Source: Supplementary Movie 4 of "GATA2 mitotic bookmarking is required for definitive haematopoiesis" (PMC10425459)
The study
The authors ask whether transcription factors used to reprogram cells towards blood (GATA2, GFI1B, FOS) stay on chromatin during mitosis, which parts of GATA2 matter for this, and what role this has in mouse blood development.

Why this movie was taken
It is part of a test of GATA2 point mutations found in patients. Human HEK 293T cells were co-transduced with GATA2 carrying C373R, a mutation in the C-terminal zinc finger of the DNA-binding domain linked to Emberger syndrome, fused to mCherry (red), and with H2B-mTurquoise (blue), which marks DNA. Overlap of the two looks magenta or purple. It is a single merged panel of live widefield fluorescence; the legend also mentions phase-contrast, but none is evident in the two frames checked. One image was taken every 5 min, and the clip is cut to one cell division. The printed clock runs from 0 to 200 min. Scale bar 10 µm.

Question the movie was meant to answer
Where is the mutant GATA2 relative to the DNA before, during and after cell division?

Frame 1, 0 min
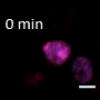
GATA2 is a zinc-finger transcription factor that enters the nucleus and grips GATA motifs, mainly through its C-terminal finger. C373R replaces a cysteine expected to help hold that finger's zinc ion, so the fold, and with it DNA binding, is probably damaged. Mitosis tests this: when the nuclear envelope breaks down, a factor that binds chromatin well can stay on the chromosomes, whereas a weak binder is free to spread through the cytoplasm until daughter nuclei re-form and import it. H2B-mTurquoise, built into nucleosomes, shows where the DNA is throughout.

The brightest cell is apparently still in interphase: its H2B signal fills a broad nucleus about 15 µm across, with no resolved chromosomes or metaphase plate. Mutant GATA2-mCherry occupies the same area, with little signal around it, so the mutant still accumulates in the nucleus. This overlap doesn't prove DNA binding, because an intact envelope would also confine unbound protein. Both markers seem stronger in two patches, perhaps denser or thicker chromatin, though widefield blur prevents a firm reading. The neighbouring nucleus expresses less of both and has a dark hollow, probably a nucleolus. A third cell shows only faint mCherry, consistent with uneven co-transduction.

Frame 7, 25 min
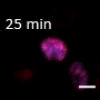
The nucleus that should later divide is changing shape while its envelope probably stays intact. A cleft opens along one side by 15 min, shifts its apparent orientation at 20 min as the nucleus turns or deforms, and is still there at 25 min, leaving a kidney-shaped nucleus. Two causes are plausible: microtubules pulling or pushing on the envelope near the centrosomes, as in other cells close to breakdown, or condensing chromatin drawing the envelope inward, as reported in late G2 and prophase [PMC10338514]. An ordinary lobed interphase nucleus rotating would look similar, so this doesn't establish mitotic entry, and H2B shows no resolved chromosomes.

GATA2-C373R follows the new outline with little signal in the surrounding cytoplasm, as expected if it is still enclosed. H2B is relatively stronger beside the cleft and mCherry toward the opposite rim, so the mutant may not track DNA density closely, though movement between the two exposures could produce this offset. The two bright patches have become less distinct, making stable dense chromatin a weaker explanation. The neighbour remains in interphase, its hollow persisting.

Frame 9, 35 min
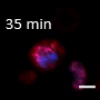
The cell has entered mitosis, and its nuclear envelope probably broke down between 25 and 30 min. By 30 min GATA2-C373R forms a halo beyond the H2B, and by 35 min it reaches across a rounded area about 20 µm wide, as expected once nothing confines it. Meanwhile H2B has gathered from a broad nucleus into a compact, uneven band, consistent with condensed chromosomes in prometaphase or nearing metaphase.

The mutant is not concentrated on the strongest H2B: mCherry is weak there and brightest in a speckled arc alongside, suggesting that most of it has left the chromosomes. Its spread is uneven, though, and the arc carries some H2B, so residual binding, clumping of misfolded protein or movement between exposures all remain possible. The neighbour still holds both markers together in interphase, which argues that release accompanies mitosis. Its nucleus has also become bean-shaped by 30-35 min without releasing the mutant, so the first cell's cleft may have preceded breakdown without being a sign of it.

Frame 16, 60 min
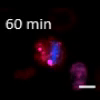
The cell has reached metaphase and is still there. By 40 min H2B has tightened into a straight plate, and at 60 min it remains one plate about 14 µm long, with no separated sister sets. The plate tilts and goes from one side of the cell to the other, so the spindle, or the whole rounded cell, is probably turning; cortical dynein pulling on astral microtubules drives such rotation in other cells.

Most GATA2-C373R is off the plate: its diffuse signal over the DNA is only about two-thirds to three-quarters of that beside it, which weakens the residual-binding explanation for the 35 min arc. The mutant is also changing state: fine speckles at 40 min give way to discrete bright foci from 45 min, most numerous at 50-55 min, and somewhat fewer stand out at 60 min. Misfolded protein may be clumping or forming condensates that merge, though foci may also leave focus. The brightest, at the plate's end, carries both signals: an aggregate trapping H2B, a stray chromosome or channel bleed-through could explain it. The dimmer neighbour, still in interphase with a bean-shaped nucleus, has only fine speckles, so mitosis or higher expression may promote the large foci.

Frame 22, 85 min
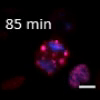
The cell has passed from metaphase into anaphase. H2B stays in one mass through 80 min, then by 85 min forms two sets about 14 µm apart, so the sisters separated within one 5-min interval. This abrupt split fits checkpoint release and cohesin cleavage by separase, followed by spindle-driven separation. Before that, the plate kept reorienting and looked broader at 75 min, probably because it tilted out of the focal plane. Tilt could also explain why one sister set now looks dimmer.

GATA2-C373R is not enriched on either set, so early anaphase brings no obvious return to chromatin. Diffuse mutant is no longer clearly dimmer over the DNA than beside it, as it was at the plate, but smaller chromosome sets covered by more out-of-focus cytoplasm could explain that. Several discrete foci persist around and between the sets while the diffuse signal looks weaker, suggesting that more mutant has condensed or aggregated. Their return after 60 min favours movement through focus over steady merging then. Several foci away from the DNA look mixed in signal, making a stray chromosome less likely than bleed-through or trapped H2B.

The neighbour has lost its bean shape and is rounder by 65-75 min, still in interphase, so that bend was reversible.

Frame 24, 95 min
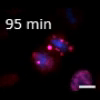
The cell is now dividing its cytoplasm, probably as an actomyosin ring pinches it between the two chromosome sets. By 90 min a gap in GATA2-C373R signal separates two daughter-sized bodies, and it persists at 95 min, although a thin connection would be hard to see here. The H2B masses stay about 14-15 µm apart, so most chromosome separation came before or during the early furrow.

The mutant has not clearly returned to DNA. In the sharper daughter, H2B forms a compact band with GATA2-C373R mostly around it, in a halo and several foci, one touching the band's edge. Nuclear import therefore has probably not resumed there. The other daughter shows more overlap and one bright focus, but out-of-focus blur could mix the signals. The foci have survived furrowing and look unevenly shared, although focus could exaggerate this.

A faint H2B bar in another cell changes orientation between 90 and 95 min, possibly a rotating metaphase plate.

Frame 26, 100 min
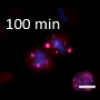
Both daughters still keep much of their GATA2-C373R outside the DNA, 15–20 min after the sisters separated. In the daughter with the narrow H2B band, diffuse mutant is no stronger over the band than beside it, apart from one brighter, slightly mixed spot, perhaps a focus lying above or below. In the daughter that was blurred at 95 min, two foci now stand clear at the chromatin's edge, but diffuse mutant still lies over the H2B, somewhat more strongly than around it. Because that daughter remains soft-edged, protein above and below the DNA could explain this as well as early import.

In other human cells, envelopes usually re-form around chromatin within roughly this time. Here the nuclei may be importing little mutant so far, or much of it may be locked in foci too large for nuclear pores. Fewer small foci are visible, while two large ones persist beside the band; merging, dissolution or loss of focus could explain this.

The interphase neighbour's hollow is less distinct, and fine mCherry speckles still show within its nucleus, so weak clustering may not require mitosis.

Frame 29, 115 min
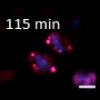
Both daughters are probably rebuilding their nuclei, and the first diffuse GATA2-C373R appears to be returning to them 20–30 min after the sisters separated, while the brightest signal stays outside in foci. At 105 min diffuse mutant is stronger over the H2B than beside it in both daughters, the reverse of metaphase, and this lasts to 115 min in the daughter with the narrow band. In the other, H2B softens and fades by 115 min, consistent with decondensing chromatin, but its diffuse mutant is again about equal inside and out. Import has probably begun, though flattening cells and blur make the amount uncertain. The gap between the daughters grows dark by 110-115 min, so their cytoplasm is well separated.

The persistent foci support the idea that part of the mutant is locked in bodies that cannot enter nuclei. In the broader daughter a diffuse patch shrinks into a bright focus by 115 min, through condensation or movement into focus, so focus counts remain unreliable.

The interphase neighbour's nucleus has a notch at 110-115 min and still holds both markers. It was bean-shaped earlier and rounded up again, so indentation alone doesn't predict mitosis. In the other faint cell the H2B bar is replaced at 105 min by two dim, separate masses, and at 110-115 min a compact mass lies off to one side; this fits sister separation around 105 min.

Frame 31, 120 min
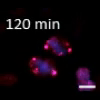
The daughters continue a slow, partial nuclear return of GATA2-C373R about 35–40 min after the sisters separated. In both, diffuse mutant over the H2B is stronger than in the nearby cytoplasm, so exclusion from the DNA has ended, but the level over the DNA has hardly risen since 105 min and the brightest mutant remains in foci. In the daughter with the band-like chromatin, H2B looks slightly broader and softer, and mutant is strongest over one end. Its persistence at the same end makes a single-exposure artefact less likely, but local import and mutant lying above or below the DNA remain possible.

The main foci survive outside the chromatin in both daughters, but several change form: a large round one becomes irregular, and another resolves into a small cluster. Some may be groups of smaller bodies rather than single drops, though a focus change could also reveal this.

The interphase neighbour's nucleus deforms fastest, going from notched to sharply bent in 5 min. It keeps both markers together without a halo, so its envelope is probably intact. In the other faint cell the compact H2B mass has faded from view, so its probable division can't be followed further.

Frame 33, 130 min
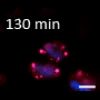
The neighbour has now entered mitosis, repeating the mutant's release from DNA in a second cell. At 120 min its bent nucleus still held both markers together. By 125 min H2B gathers into a dense patch with GATA2-C373R beside it, and by 130 min H2B is a compact band while the mutant spreads in a wide halo, so its envelope probably broke down between 120 and 130 min. Its latest notch and sharp bend came just before this, as the first cell's cleft did, and may belong to mitotic entry. The same nucleus was bean-shaped an hour or more earlier and recovered, however, so only the rapid final deformation is a candidate prelude. This cell was dimmer and lacked large foci beforehand, so neither high expression nor prior aggregation seems necessary for release. A diffuse clump in its halo may be an early focus.

In the daughters, H2B is broader and fainter, as expected while chromatin decondenses. That makes the two markers look more mixed, but the diffuse mutant over the DNA has not grown appreciably stronger since 120 min, so the change says little about further import. The cluster seen at 120 min has resolved into two separate foci, supporting a group of smaller bodies, and the large foci persist outside the chromatin.

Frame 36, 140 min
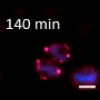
The second cell has probably reached metaphase, 10–20 min after its envelope broke down, much like the first cell. Its H2B straightens by 135 min and by 140 min forms one plate about 13 µm long, as expected when spindle microtubules align paired chromosomes. GATA2-C373R surrounds the plate as a diffuse halo, with no clear enrichment on the DNA, so exclusion is repeated at the same stage. The clump seen at 130 min is gone by 135 min, so it was probably not a lasting focus. Without comparable foci, this cell suggests that aggregation isn't needed to keep the mutant off chromosomes; its lower expression may explain why few form.

In the daughters, diffuse mutant overlaps the dim H2B, consistent with slow import, while the brightest foci stay outside. One focus lengthens into a bar with a brighter end, perhaps several bodies joining or lining up along the nuclear edge. The other daughter's chromatin curves around a dark hollow, possibly an indentation in the rebuilding nucleus.

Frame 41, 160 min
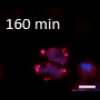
The second cell has entered anaphase, about 20-35 min after its envelope broke down, roughly half the time the first cell took, perhaps because its chromosomes attached to the spindle sooner. Its plate drifts and tilts until 150 min. By 155 min a shorter H2B mass has moved toward one pole, with H2B signal at the field's edge marking the probable sister set. By 160 min the visible set, about 7-9 µm long, has moved farther away, consistent with spindle-driven separation. GATA2-C373R lies diffusely around and between the sets without clear enrichment on DNA, brightest between them at 155 min, so the lack of retention continues into anaphase here too, without large foci.

In the first cell's daughters, diffuse mutant overlaps much of the broad, faint H2B and stays stronger there than in the nearby cytoplasm, which fits rebuilt, importing nuclei, though it says nothing about DNA binding. The main foci still sit at the chromatin's margins. The bar-like one becomes an irregular cluster, supporting several bodies rather than one fused drop. The other daughter's chromatin still curves around its hollow, so a lasting indentation or fold of the rebuilding nucleus remains possible.

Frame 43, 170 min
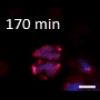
The first cell's daughters gain more nuclear mutant: about 85–90 min after the sisters separated, diffuse GATA2-C373R overlaps nearly all the broad H2B and is roughly a fifth brighter over it than at 160 min, in both daughters. H2B itself brightens less, so continued import is the likeliest cause. One daughter's chromatin still curves around its hollow, now a dark line between two lobes. Beside that same daughter, a compact focus loosens at 165 min and becomes a dimmer, broad patch against the nucleus by 170 min. The body may be dissolving and releasing protein for import, though leaving focus would look similar. Other foci persist at the chromatin margins, so dispersal isn't general. The other daughter's chromatin also shows a small dark notch along one edge.

The second cell is in late anaphase or telophase. Its second H2B mass now comes into view, about 16 µm from the first, supporting the proposed sister set. Mutant remains mostly around both sets, but a compact spot of mutant sits on one end of the turning, dimmer set at 165 and 170 min. This could be early import, a small focus, or protein lying above or below the DNA.

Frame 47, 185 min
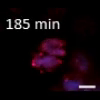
The first cell's daughters are probably settling into interphase, about 100 min after their sisters separated. Diffuse GATA2-C373R fills the H2B area in both and has risen again since 170 min, while H2B there has changed less. The daughter with the hollow keeps a dark interior between its lobes, partly ringed by both markers at 185 min; a fold is the likelier reading because the hollow has lasted since about 130 min, but a re-forming nucleolus remains possible. The daughters also slide past each other, probably as they spread or move.

Most foci look dimmer or smaller by 185 min, just as the nuclei brighten. This fits slow dispersal that frees mutant for import, but clearance, new synthesis or defocus remain possible. The focus that looked loose at 170 min was compact again at 175 min before being lost, so a change of focus may explain that frame.

In the second cell, both daughters' H2B looks broader or softer by 180–185 min, with diffuse mutant somewhat stronger over it than around it. This suggests decondensation and early import about 30 min after separation, although one daughter is blurred and the other lies partly beyond the field's edge. Neither shows enrichment that would require DNA binding.

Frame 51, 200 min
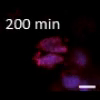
The second cell is now rebuilding both nuclei, and mutant is returning to both, 40–50 min after its sisters separated. In the daughter near the field's edge, diffuse GATA2-C373R over the H2B climbs gradually and by 195–200 min is mixed across a broad, smooth nucleus; some of that breadth appears because the nucleus moves farther into view. Its sister is dimmer and softer, but there too mutant and H2B now occupy the same area, with less mutant around it.

In the first cell's daughters, mutant still fills both nuclei. One keeps its dark interior and folded lobe, leaving nucleolus or fold unresolved. Around the other, several small foci seen at 190 min are faint or gone by 195–200 min, while signal at one end persists as a streak; slow clearance or dispersal, merging, or defocus could explain this. Both markers brighten together there after 190 min as the nuclei look smaller, so that last rise may reflect cell shape or focus as well as import.

Across both divisions, the mutant is nuclear before mitosis, mostly off chromosomes during it, and nuclear again afterwards. This fits weakened mitotic chromatin retention, though proving the mutation's effect needs a matched wild-type comparison.

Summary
GATA2 enters the nucleus and binds GATA motifs, mainly through its C-terminal zinc finger; C373R probably damages that finger. At 0 min both markers share an interphase nucleus. The nucleus becomes cleft from 15 min, and its envelope probably breaks down by 30 min, when the mutant spreads beyond the H2B-marked DNA. Chromosomes align by 40 min, sister sets separate between 80 and 85 min, and two daughter-sized bodies are apparent by 90 min. The mutant stays mostly off the metaphase plate and gathers partly into foci, which persist outside the chromatin in the daughters. Diffuse mutant first becomes stronger over the H2B than beside it at about 105 min, stays at a partial level until about 160 min, then rises to fill both nuclei by 170–185 min while the foci fade.

A dimmer neighbour repeats the release (breakdown at about 120–130 min, plate at 140 min, anaphase by 155 min) without large foci. By 195–200 min mutant overlaps H2B in both its daughters.

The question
The movie answers where the mutant is clearly for mitosis and partly for before and after. Before division (0–25 min), GATA2-C373R shares the nucleus with DNA, but an intact envelope would also confine unbound protein. During division it spreads through the cell: at 40–60 min its diffuse signal over the plate is about two-thirds to three-quarters of that beside it, in anaphase it is not enriched on the DNA, and the second cell agrees. Afterwards diffuse mutant returns in two steps, a partial one from about 105 min and a fuller one from about 165 min, which fits import rather than continuous binding. Blur can't exclude a small bound fraction.

A companion movie gives a useful contrast. In the same cell type, GATA2 carrying another patient mutation, L359V, follows H2B closely throughout mitosis and is about three times stronger on the plate than around it. So this cell type and imaging can show retention, and its loss here points to C373R. Wild-type GATA2 also stays on mitotic chromosomes in another companion movie, but in fibroblasts. One or two cells per movie can't settle the effect; matched wild-type cells would.

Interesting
First, the brighter C373R cell forms mutant foci in mitosis that outlast division, whereas the L359V cell, with comparably strong nuclear signal, shows none. Misfolded protein may aggregate or condense once released, and foci too large for nuclear pores might hold back part of it: the nuclei brighten as the foci fade. I am confident the foci exist, but unsure of their nature. Photobleaching recovery, chaperone or aggregate markers, and matched expression levels would test this.

Second, both nuclei indent or bend shortly before apparent envelope breakdown. Microtubule forces or condensing chromatin [PMC10338514] could do this. The neighbour was also bean-shaped at about 30–60 min and rounded up again before its mitosis, so indentation alone is not a reliable sign, and my confidence in a link is low. Lamin, centrosome and chromatin-condensation markers, with microtubule or dynein inhibition, would test it.

Third, the first cell takes about 50–60 min from breakdown to anaphase, the second about 20–35 min. The L359V cell, without foci, takes about 45–55 min, so the first cell's timing looks ordinary and there is no good sign that mutant load delays it. Ordinary variation is enough to explain two cells; timing many cells against mCherry level would tell.

